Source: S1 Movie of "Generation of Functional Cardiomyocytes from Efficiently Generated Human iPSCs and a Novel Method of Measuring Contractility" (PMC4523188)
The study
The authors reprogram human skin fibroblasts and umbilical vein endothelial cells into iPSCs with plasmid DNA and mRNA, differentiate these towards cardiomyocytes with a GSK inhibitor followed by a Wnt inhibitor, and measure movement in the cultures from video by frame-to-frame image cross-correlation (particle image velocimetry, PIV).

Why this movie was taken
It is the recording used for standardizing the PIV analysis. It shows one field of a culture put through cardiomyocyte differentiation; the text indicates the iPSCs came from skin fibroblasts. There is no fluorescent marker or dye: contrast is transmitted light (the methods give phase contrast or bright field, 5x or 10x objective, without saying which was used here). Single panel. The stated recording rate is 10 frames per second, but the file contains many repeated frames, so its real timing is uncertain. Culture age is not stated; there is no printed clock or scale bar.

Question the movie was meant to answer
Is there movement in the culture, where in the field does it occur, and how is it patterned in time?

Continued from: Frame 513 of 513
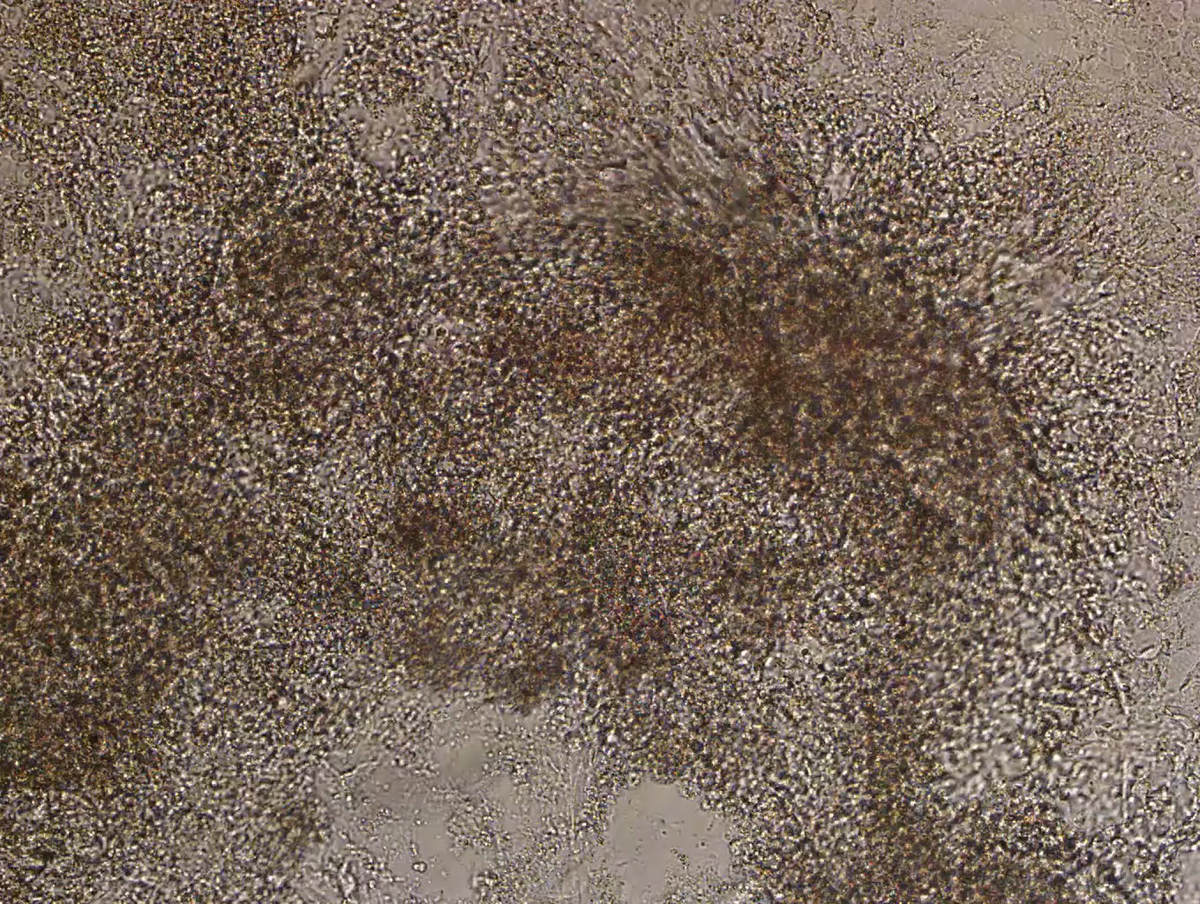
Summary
The culture contains two contractile regions that beat in a fixed order. After a beat already under way in frame 1, the thick ridge contracts every 26 to 28 frames from frame 27 to frame 513, with none missed. The opposite ridge follows in every complete beat, about 1.5 frames later, and this delay does not drift.

Each cycle is one contraction. Cells around each ridge move inward within two or three frames, are held there, return over about five or six frames and then rest for over half the cycle. The thick ridge's margin moves by roughly 0.5% of the field width and the opposite ridge's by about 1%. The two smears per cycle are shortening and relaxation, not double beats. The opposite ridge stays shortened about eight frames against six, so it releases about three frames after the thick one.

Calcium-triggered myosin contraction of coupled cardiomyocytes is the probable cause, with calcium removal and elastic recoil restoring the tissue. Calcium, voltage and cell identity were not seen. Excursions stay the same size and resting positions nearly unchanged, so I see no fatigue, detachment or lasting remodelling.

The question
The culture moves rhythmically, and the movie shows this clearly. Movement converges on the thick ridge from its flank and far edge (frames 1, 27, 513) and on the opposite ridge from all visible sides (frames 3, 29, 163, 351, 433, 487). The outward return is seen at frames 7 and 33 for the thick ridge and 37 and 279 for the opposite one. Frame 21 shows the shared rest. The gaps barely move, which excludes stage drift.

The bridging tissue between the ridges moves too: it is drawn toward the thick ridge, then reversed toward the opposite one, before recoiling. Only the dense middle of the sheet is nearly still.

The temporal pattern is clear in frame units: one beat per 27 frames, thick ridge first. The true rate is only partly answered. At 10 frames per second it would be about 22 beats per minute. Adjacent frames always differ during movement, but the real interval between frames cannot be checked.

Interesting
The two ridges keep their order and delay throughout, so they are probably linked (fairly confident). Gap-junction conduction and a shared pacemaker would look alike. Mechanical entrainment is also possible: the thick ridge stretches the opposite ridge's near edge just before that ridge contracts, and cardiomyocytes can be entrained by rhythmic stretch (PMC5797104). Voltage or calcium imaging, then cutting the bridging tissue or blocking gap junctions, would help separate these.

The bridging tissue is pulled both ways and shows no centre of convergence of its own. It could be passive stroma, or cardiomyocytes that conduct or contract without net shortening because forces balance (low confidence in either). In cell-chain cultures, fibroblasts can link cardiomyocytes electrically, with slower propagation (PMC3123623). Calcium imaging, troponin and vimentin staining, and traction-force mapping would distinguish these.

Both ridges' surroundings are drawn in abruptly but return more slowly, to nearly the same position (confident in frame units). Slow calcium handling, described in immature stem-cell-derived cardiomyocytes (PMC4055054), or viscous drag from surrounding matrix could limit the return. Simultaneous high-speed calcium and displacement imaging would show whether calcium falls before the tissue relaxes. Isoproterenol shortens relaxation in iPSC-cardiomyocyte monolayers (PMC10352809), so it should speed the return if calcium removal is limiting.

